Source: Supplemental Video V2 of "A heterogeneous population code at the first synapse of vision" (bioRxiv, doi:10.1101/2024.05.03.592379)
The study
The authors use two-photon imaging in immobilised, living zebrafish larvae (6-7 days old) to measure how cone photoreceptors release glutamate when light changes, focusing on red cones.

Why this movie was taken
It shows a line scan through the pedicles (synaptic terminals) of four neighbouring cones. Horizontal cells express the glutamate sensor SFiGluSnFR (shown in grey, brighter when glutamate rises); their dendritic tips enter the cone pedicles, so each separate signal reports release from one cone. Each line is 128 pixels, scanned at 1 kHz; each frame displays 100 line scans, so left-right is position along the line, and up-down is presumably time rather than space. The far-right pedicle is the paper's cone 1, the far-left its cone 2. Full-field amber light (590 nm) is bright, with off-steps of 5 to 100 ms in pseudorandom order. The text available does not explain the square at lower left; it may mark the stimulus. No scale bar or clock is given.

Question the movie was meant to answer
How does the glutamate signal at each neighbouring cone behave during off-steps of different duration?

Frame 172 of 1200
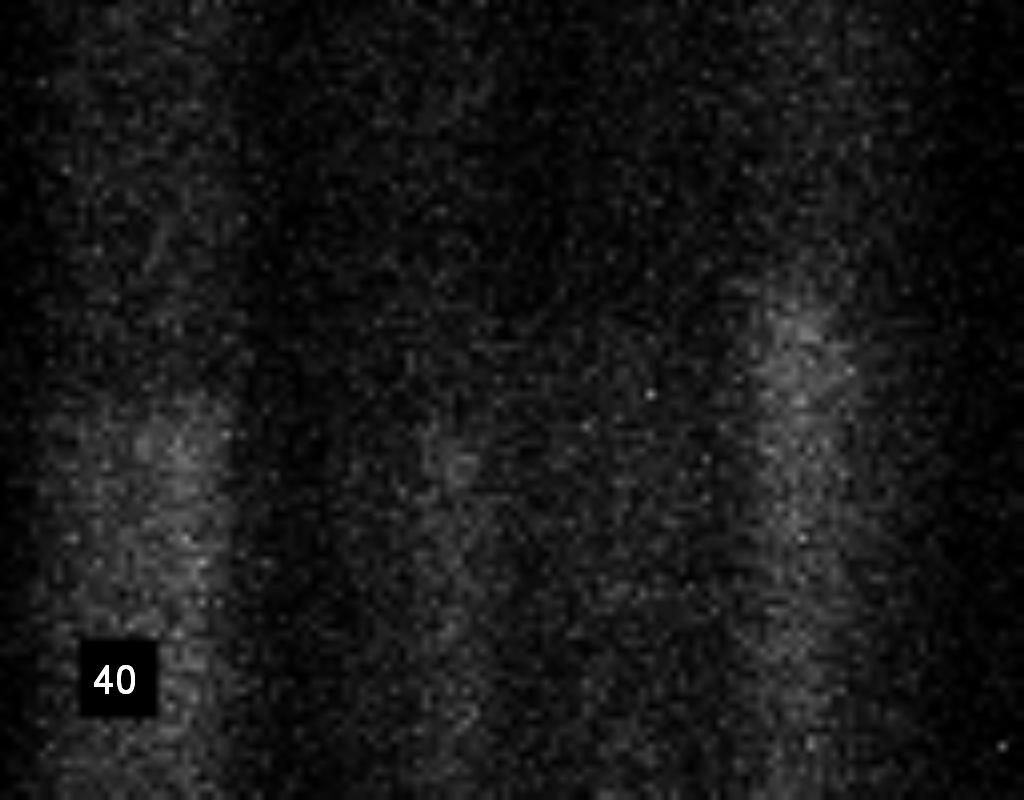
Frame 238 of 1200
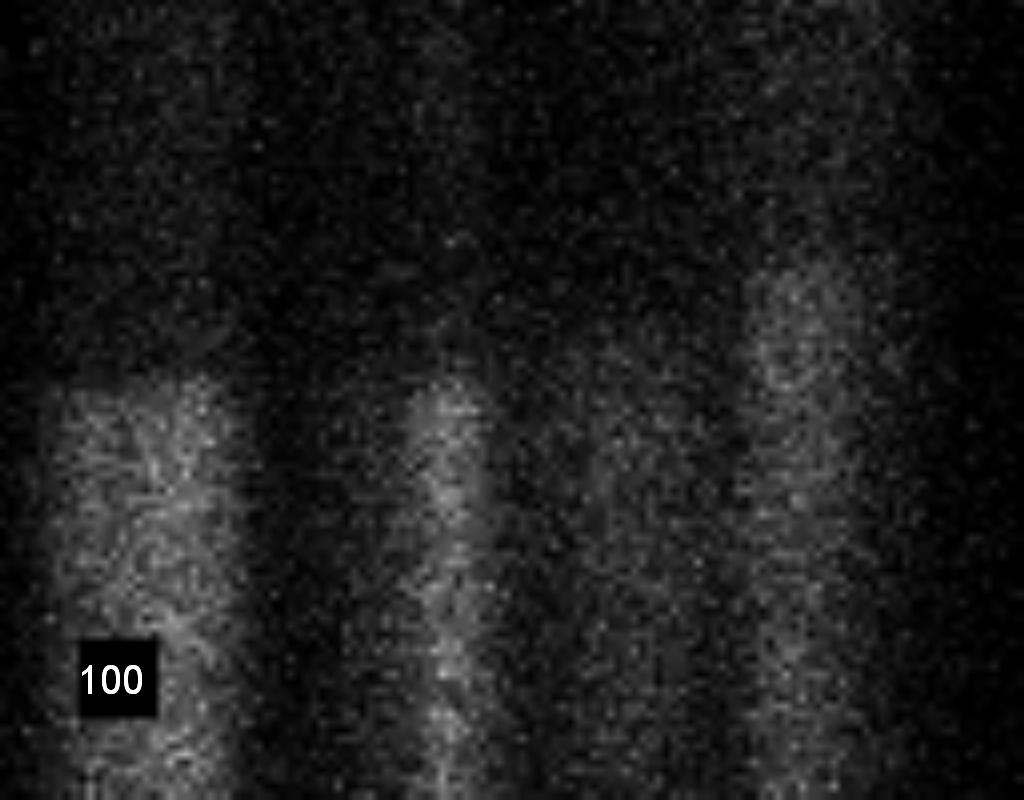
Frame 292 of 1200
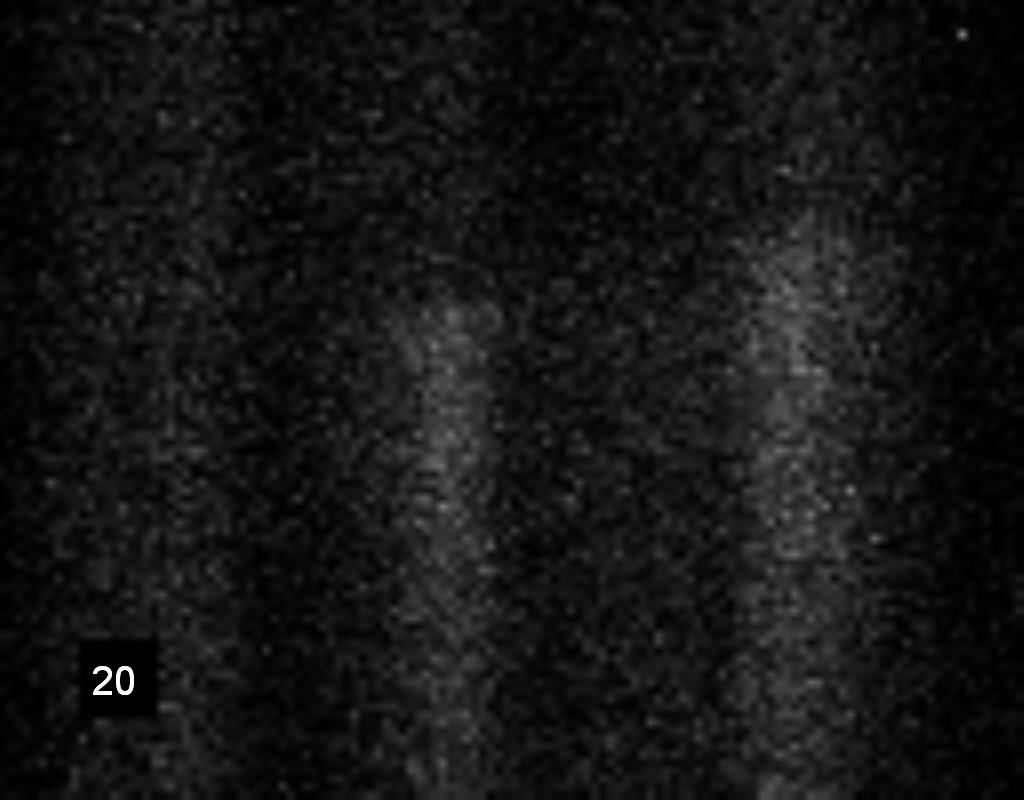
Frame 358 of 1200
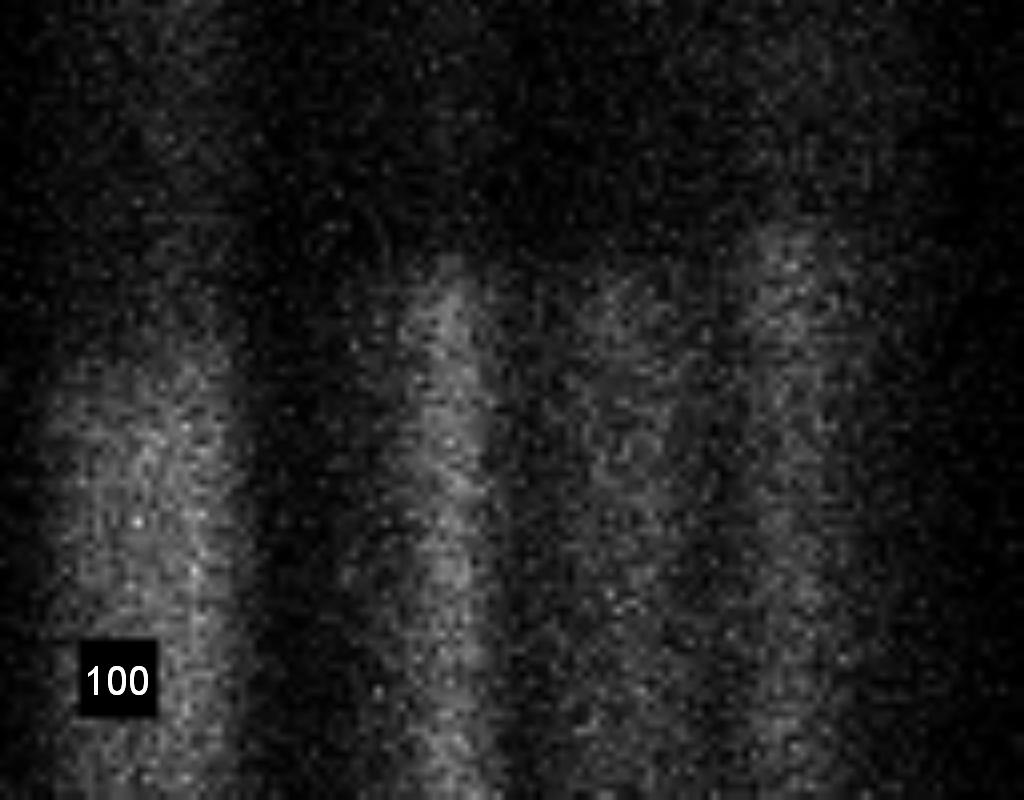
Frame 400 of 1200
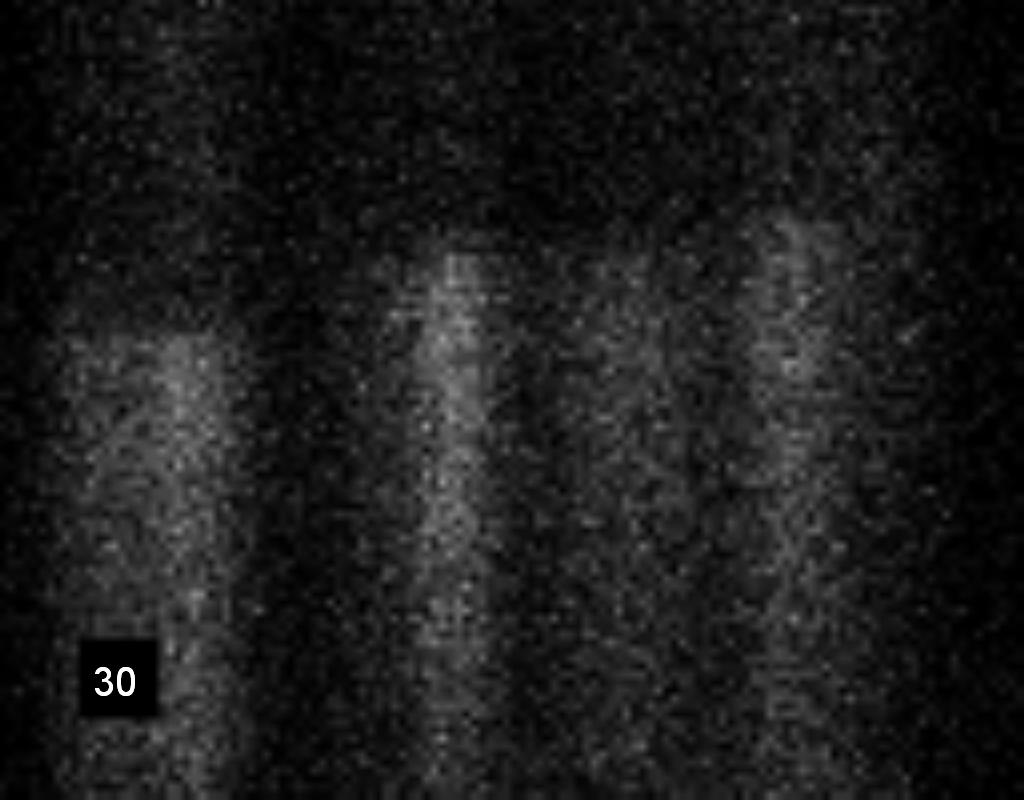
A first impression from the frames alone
Cones turn a graded dark stimulus into abrupt, threshold-like bursts, with failures and successes to identical steps. Seen: once responses appear, SFiGluSnFR often jumps within a few 1 ms lines and then fades over tens of ms (172, 358, 400, 582, 1042). Near threshold the same step can fail or fire: the middle cone beside cone 2 fails at 18 ms (598) but jumps strongly at 18 ms (736), and cone 2 moves from little release at 18-20 ms to strong release at 30 ms. Known: cone light responses are classically graded, and phototransduction low-pass filters brief steps, so a smooth graded rise would be expected. Inference: a regenerative step in the terminal, such as a calcium-channel depolarisation, synchronises many ribbon vesicles. Intermediate responses (308, 924, 1132) show it is not purely all-or-none.

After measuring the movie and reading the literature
Long dark steps mute cones' next borderline response
Fish cones answer brief dark steps with quick, steeply growing glutamate pulses, and in three of the four cones scanned in one fish a borderline step often failed because a long dark step had come just before it, with no clear sign of an all-or-none spike.

Cones release glutamate when light goes off. The first reader saw abrupt bursts in this four-cone scan, saw identical short dark steps fail or succeed, and proposed a regenerative event in the terminal. The tests that claim most needs, terminal calcium or voltage and a channel blocker, cannot be run on this movie.

The pixels support part of the observation. I recovered all 275 steps. In all four cones each response climbs in about 8-13 ms and grows steeply: cone 2 averages 15 units at 20 ms and 54 at 30 ms. Its neighbour ranges from 4 to 54 at 18 ms, but varies 5-7% at plateau. The red cone in the other movie rises in 30 ms, so abruptness is not general.

All-or-none firing is not supported. In three of four cones, near-threshold amplitudes fill the range. A two-group model was preferred in 8 of 28 small groups, which speaks the other way, though drift and history inflate that test. Stereotyped shape, sigmoid curves, large spread and cone 2's missing responses are in the paper, which attributes bursts to a stocked vesicle pool.

The failures were informative. With slow drift removed, a near-threshold step evokes less glutamate after a long previous step in three of four cones (rho -0.41, -0.58, -0.49; permutation p=0.001). In cone 2 it is not significant (-0.22, p=0.088). The effect persists in the second half of the recording. It comes mainly from previous steps of 40-100 ms; among shorter ones it remains only in one cone. The reader's failed trial followed a 100-ms step, the successful one two 5-ms steps. The immediately following step shows no relation; one later placebo lag in one cone reached p=0.015. History and drift predict about half to two thirds of within-duration variance in three cones, none in cone 2; drift is the larger part in two of them.

Is this an emptied vesicle pool? Full bursts evoked by steps of 30 ms or less did not suppress the next response, and plateaus change only 1-8%. That favours a shift upstream, by light adaptation, rebound hyperpolarisation or horizontal-cell feedback. This is inference: long darkness also prolongs release, and sensor saturation could hide pool changes.

I found no such analysis in the parts of the paper I opened. Adaptation and depletion at cone synapses are familiar, so this is a new case of a known kind: three cones, one scan, one fish. Paired off-steps at varied intervals, with and without horizontal-cell block and with terminal calcium, would decide it.

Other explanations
1. Regenerative calcium-channel event (first reader). For: steep threshold, stereotyped rise, two-Gaussian preference in 8 of 28 groups. Against: amplitudes fill the range in 3 of 4 cones; shared variation follows stimulus history. The needed test, terminal voltage or calcium with a channel blocker, cannot be run here. About 10% as main cause; a sub-regenerative boost is not excluded.
2. Vesicle depletion by the previous step. For: long steps, which hold release up longest, suppress most; the small c1 plateau fall. Against: full bursts from short steps do not suppress and plateaus fall only 1-8%. About 20% as main history mechanism.
3. Random release or threshold. For: roughly half the variance in c1 and m1, a third in m2 and nearly all in c2 is unexplained. Against: the rest is predictable. About 35% as the larger part across all four cones.
4. Sensor nonlinearity or saturation makes the steps. For: all cones plateau. Against: thresholds differ between cones sharing the sensor. About 15% for the threshold; likely contributor to the plateau.
5. Movement, focus, display or splice. Against: baseline does not vary with the previous step, no clipping (99.9th percentile at most 140 of 255), regular timing, cones differ at the same moment. Under 3%.

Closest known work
Nearest: the source preprint (opened): same recording, steep sigmoids, stereotyped shape, large near-threshold sd. Left as new: dependence of near-threshold trials on a long previous step in 3 of 4 cones, and shared variation between them.
PMC8318593 (passages opened): zebrafish UV-cone glutamate and calcium with a ribbon-pool model, transient and sustained release; other cone type, no brief-step threshold or previous-step test in the passages read.
PMC7383236 (passages opened): UV-cone release, same sensor; burst after refilling in light; no trial history in the passages read.
PMC10165083 (passages opened): fish and frog red-sensitive cones recover sensitivity slowly after bright steps; bears on drift only, and concerns phototransduction.
Not opened (abstracts or openings only): PMC5504102 independent cone ribbons; PMC4697520 modelled release and refilling in pulse trains. Searches for regenerative cone calcium events gave no direct match; such responses in isolated cones are recalled, not checked.

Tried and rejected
Clustering of printed numbers first confused 10/16/18 and 20/30/50; corrected by eye and confirmed by 25 repeats each. Long-window history correlations changed sign because of drift, so time was removed and permutation and placebo lags added. Cone 2's history effect (p=0.036) was dropped when time was removed from both variables (p=0.088). A graded effect of all previous durations was rejected for m1 and c1: it needs steps >=40 ms. Raised baseline as cause rejected. A common clock shift alone cannot explain latency shortening, c1 about 14 ms but c2 about 25 ms. One script returned nothing and was rerun.

